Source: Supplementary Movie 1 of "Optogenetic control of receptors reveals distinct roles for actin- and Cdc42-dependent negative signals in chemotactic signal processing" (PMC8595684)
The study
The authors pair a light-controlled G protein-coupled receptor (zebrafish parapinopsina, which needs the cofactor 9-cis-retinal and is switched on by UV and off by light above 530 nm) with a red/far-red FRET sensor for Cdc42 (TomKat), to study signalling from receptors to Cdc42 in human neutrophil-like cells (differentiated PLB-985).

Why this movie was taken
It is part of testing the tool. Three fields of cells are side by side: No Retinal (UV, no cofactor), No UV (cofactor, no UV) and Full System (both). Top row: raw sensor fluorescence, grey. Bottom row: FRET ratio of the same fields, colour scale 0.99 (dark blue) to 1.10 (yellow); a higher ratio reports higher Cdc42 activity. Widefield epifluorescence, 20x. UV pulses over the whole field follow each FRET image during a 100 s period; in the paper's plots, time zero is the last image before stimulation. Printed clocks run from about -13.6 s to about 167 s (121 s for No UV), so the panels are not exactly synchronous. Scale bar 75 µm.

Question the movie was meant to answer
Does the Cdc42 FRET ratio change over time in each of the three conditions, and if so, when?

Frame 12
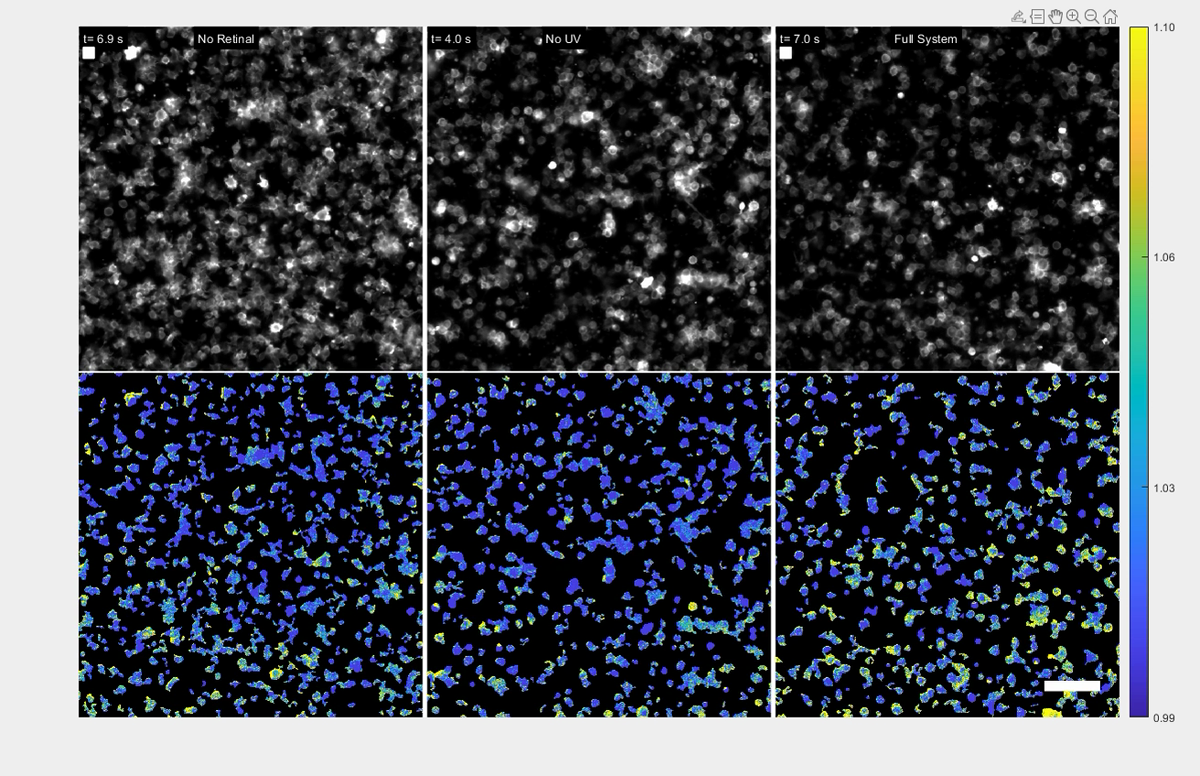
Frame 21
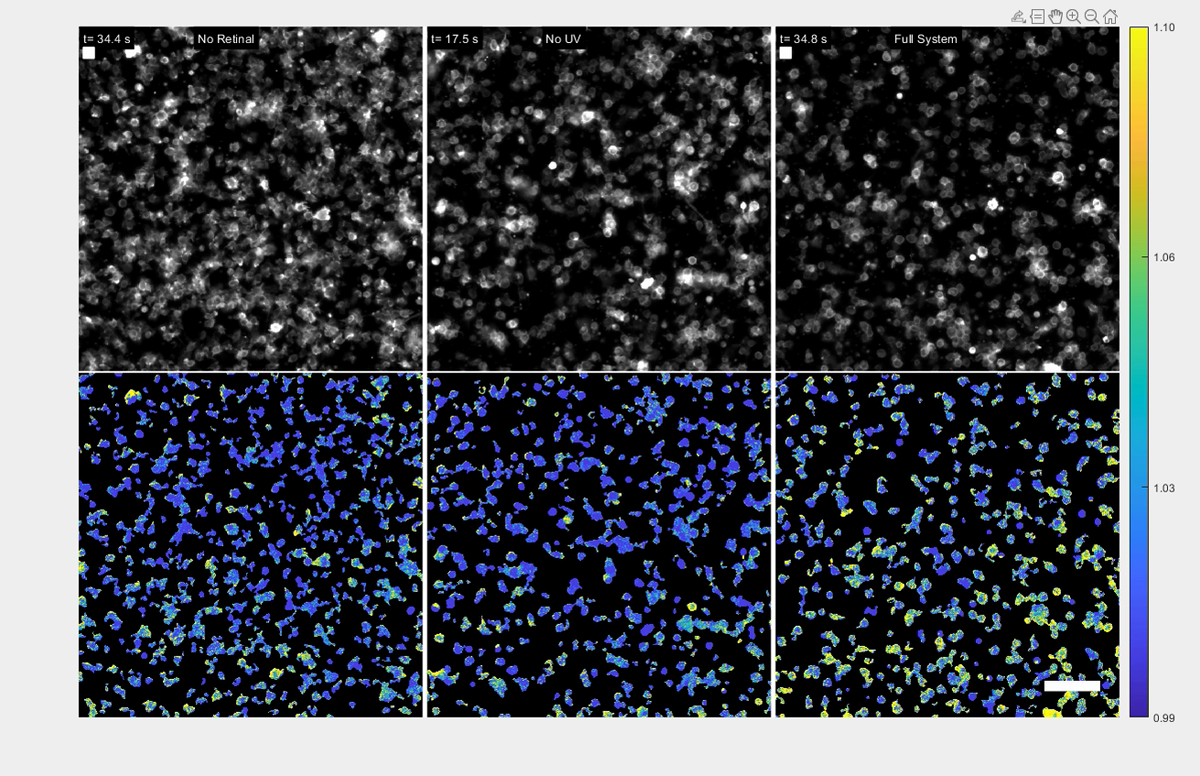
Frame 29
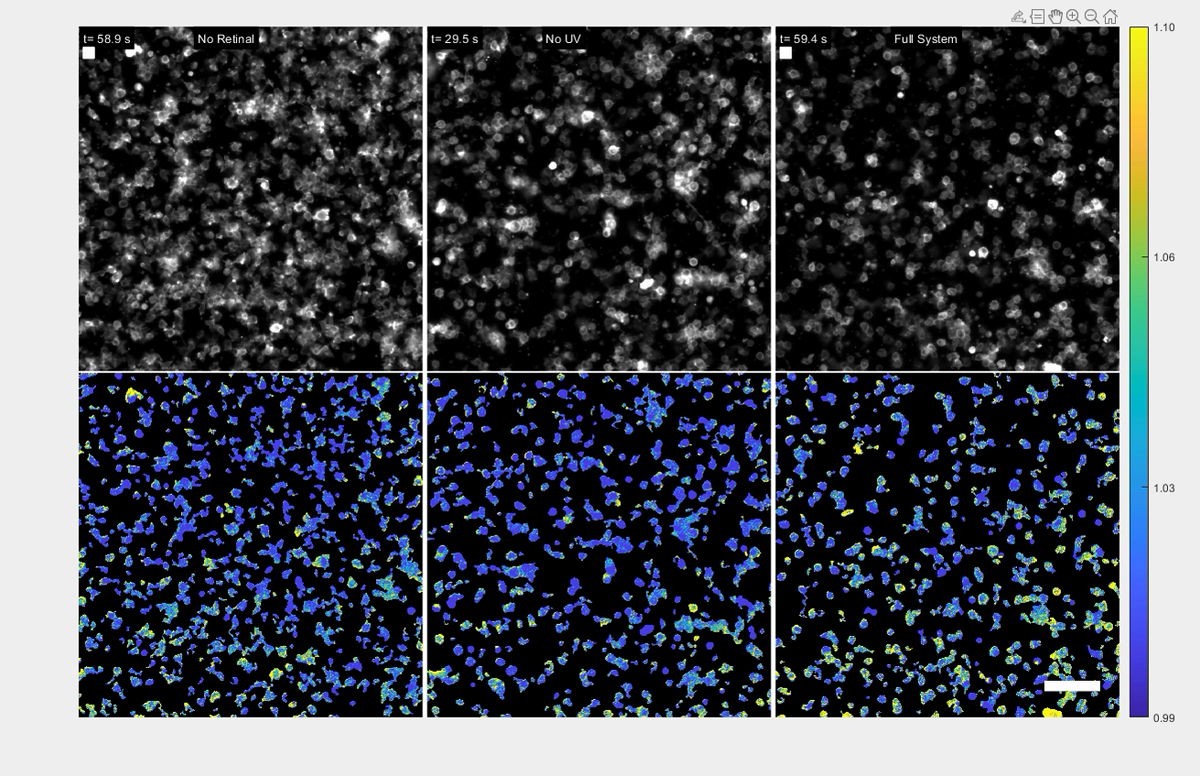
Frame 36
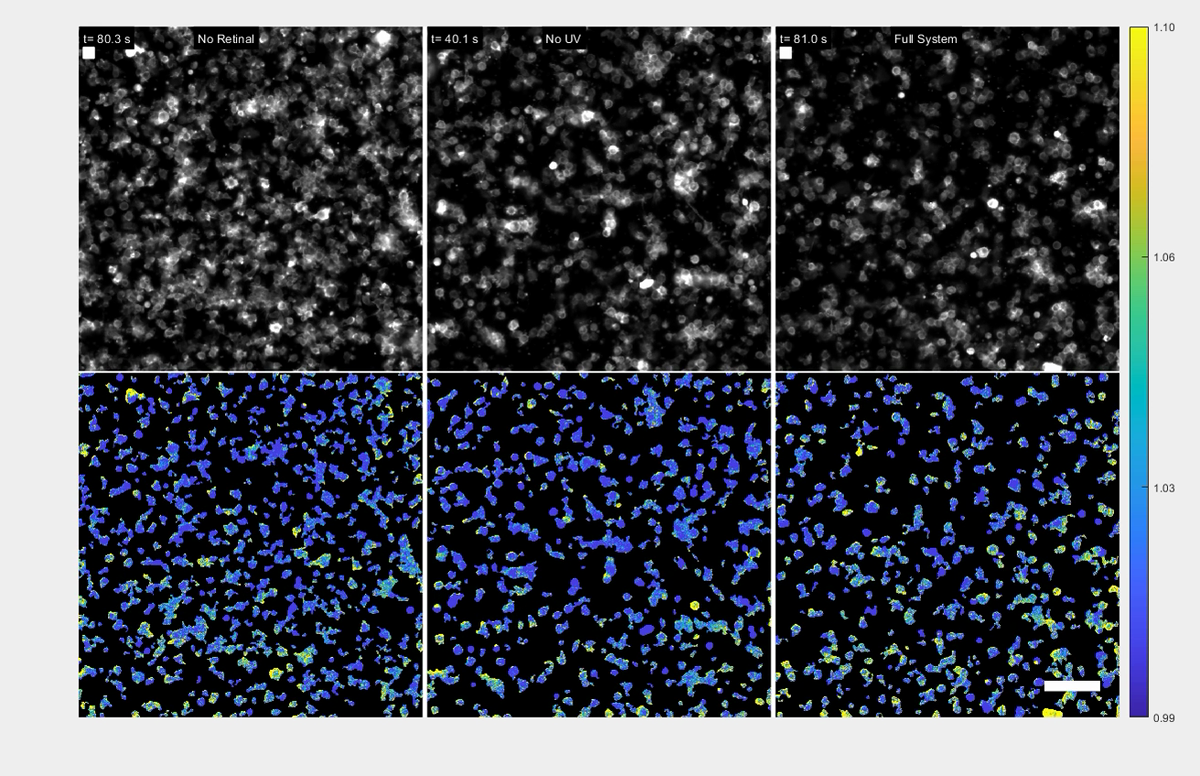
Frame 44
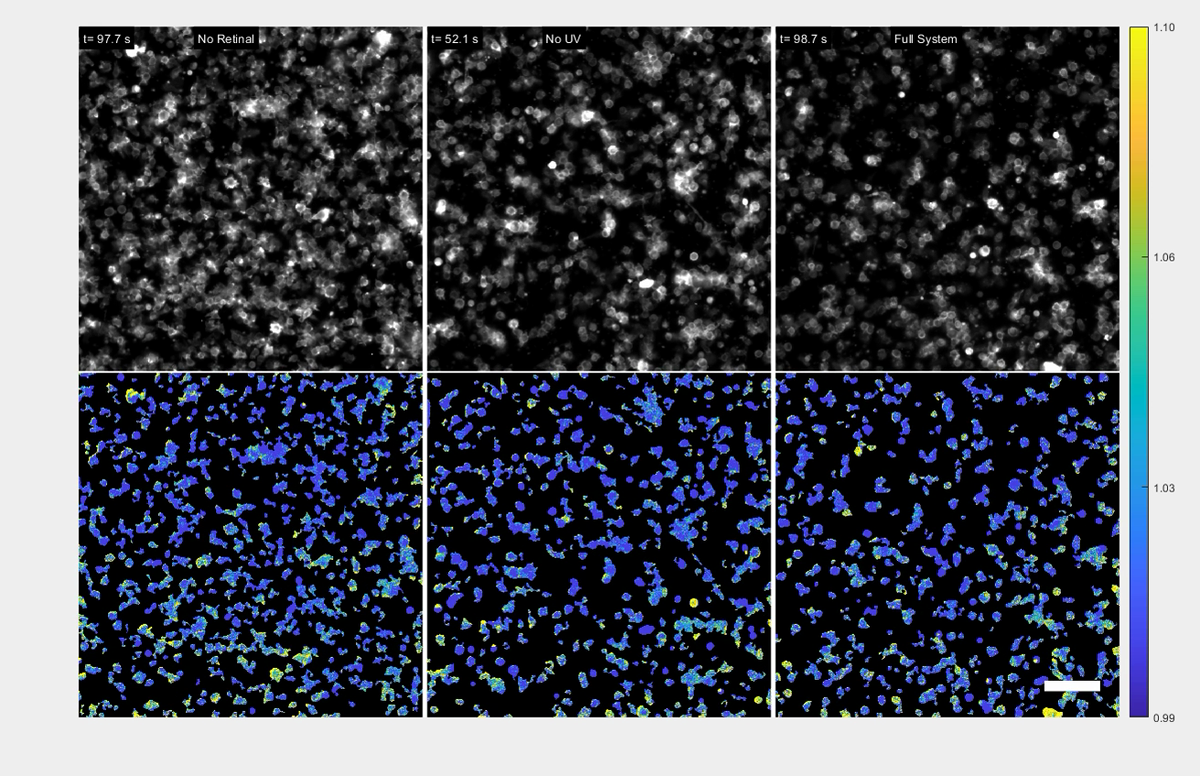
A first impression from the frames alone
Cdc42 response decays under continued pulsing but levels off above baseline. The field peaks near 16 s and falls while the UV marker is still present, flattening near 40% of the peak rise. The prompt further drop when UV ends shows that the remaining signal still depended on receptor input. Partial adaptation of this kind could arise at Cdc42 (GAPs, exchange factors), at the receptor (phosphorylation, arrestin), or from fewer receptors being re-armed per cycle. The background does not say which to expect.

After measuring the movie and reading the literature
Cdc42 response fades while UV pulses continue
In one movie field of neutrophil-like cells, the Cdc42 signal from an engineered light-switched receptor peaks within about 16 to 19 seconds and then slowly fades to about 40% of its peak while the light pulses continue; the source paper already plots and discusses this.

Three things could not be tested here: no other movie repeats prolonged global stimulation, cells were not tracked singly, and no receptor or G-protein readout exists for this protocol. The claims below concern one stimulated field and two control fields.

The first reader saw the Full System field brighten, fade while UV pulses continued, flatten near 40% of the peak, then drop when UV stopped. Most of that is real. Decoding the ratio row through the colour bar gives a peak at 16-19 s and 39-45% of the peak rise remaining at frames 39-41. Neither control field does this, and raw fluorescence is flat. The marker disappears between frames 39 and 40, and soon afterwards the fall is about 8 times steeper, so the remaining signal depends on continued input.

The levelling off is not confirmed. The slope weakens but is still clearly negative at 69-92 s, and fits put the floor at or below the starting level. Against this, the last three points are flat, the model choice depends on the mask, and a low floor is not excluded. The authors' multi-well curve ends near 37% by eye, shallower but still sloping. Clipping of the colour scale biases the movie's values; its undershoot is far smaller than the published one.

The biology is already in the source paper. Fig. 1d and Supplementary Fig. 4 plot it. Fig. 3c,d compares doses: weak input gives a near-plateau, strong input a fast decline and then a 'shoulder phase with slower attenuation', attributed to multitiered negative regulation. Cdc42 knockout removes the fast phase, and adding Latrunculin-A slows the decline further; pertussis toxin suppresses both phases of single-pulse responses. Nearly full second responses also favour inhibition downstream of Gi as the main cause (about 0.65, inferred). Limits: Latrunculin-A alone keeps both phases, decay survives the double perturbation, and those tests used other light doses.

Falling receptor drive remains open. Related parapinopsins are bound by beta-arrestin and internalised over minutes, and a receptor kinase inactivates the zebrafish one. Each cycle also alternates UV with receptor-inactivating imaging light. A G-protein sensor run in parallel would settle this.

Similar behaviour is known elsewhere: steady PI3K input gives transient Rac in HL-60 cells through Rac-dependent feedback. In Movie 3, both single-pulse panels return near baseline within about 40 s. The finding is real, ordinary and already published.

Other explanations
1) Falling receptor drive by phosphorylation, arrestin or internalisation; about 0.2 as main cause, plausible contributor to the slow phase. Untested here. FOR: UV-dependent beta-arrestin recruitment and internalisation of lamprey parapinopsin over minutes in HEK cells (PMC3031554); GRK7a inactivation in zebrafish pineal (PMC7881645). AGAINST: strong second responses (Fig. 3b), undershoot, altered decay in Cdc42 knockout.

2) Incomplete re-arming or cofactor loss per UV/imaging cycle; about 0.1. Untested. Each cycle alternates UV with FRET excitation that also switches the receptor off, at about 3 s spacing. AGAINST: at low power the response plateaus with only slight attenuation over 100 s (Fig. 3c), though dose-dependent loss is not excluded.

3) Bleaching, focus or display artefact; under 0.05 for the decay itself. Raw intensity is flat, No Retinal receives the same UV and does not move, and the multi-well plot agrees. Display clipping does bias the size.

4) True plateau above baseline: not supported within 100 s by slopes or fits, but a low floor is not excluded.

5) 'The further drop at UV end shows the remainder depends on receptor input': supported (about 0.9). Frame spacing also shortens from about 3 to 1.5 s at UV end, so receptor-inactivating imaging light doubles and may sharpen the drop.

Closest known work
Nearest: PMC8595684 (source, opened): same experiment, same curve and the same partial-attenuation reading; it describes a slowly attenuating shoulder, not a plateau. Nothing is left as new in the observation; only the unmeasured receptor contribution stays open.
PMC10553818 (opened, passages): sustained opto-PI3K input in HL-60 cells gives sustained PIP3 but transient Rac, via Rac-dependent negative feedback; bypasses the receptor, and Cdc42 is not required.
PMC9630474 (opened, passages): review of Ras adaptation to sustained chemoattractant in Dictyostelium and neutrophils; differs in GTPase and ligand.
PMC4272253 (opened, passages): slightly imperfect Ras adaptation modelled in Dictyostelium.
PMC3031554 and PMC7881645 (opened, passages): arrestin and GRK7a in parapinopsin shut-off; support the receptor rival, no Cdc42.
PMC8595366 (sister article, opened, passages): same tools, focal rear stimulation; the passages read do not describe global decay.

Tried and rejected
A first colour mask dropped mid-scale teal pixels (area fell from about 17,000 to 11,400 in Full System) and was discarded; the second mask holds area within about 11%. A plateau above baseline was fitted and not supported. Bleaching and focus were checked with raw intensity and control panels. The corner-brightness UV marker measure failed (wrong position); the marker was read from crops. Single-cell tracking was not done.

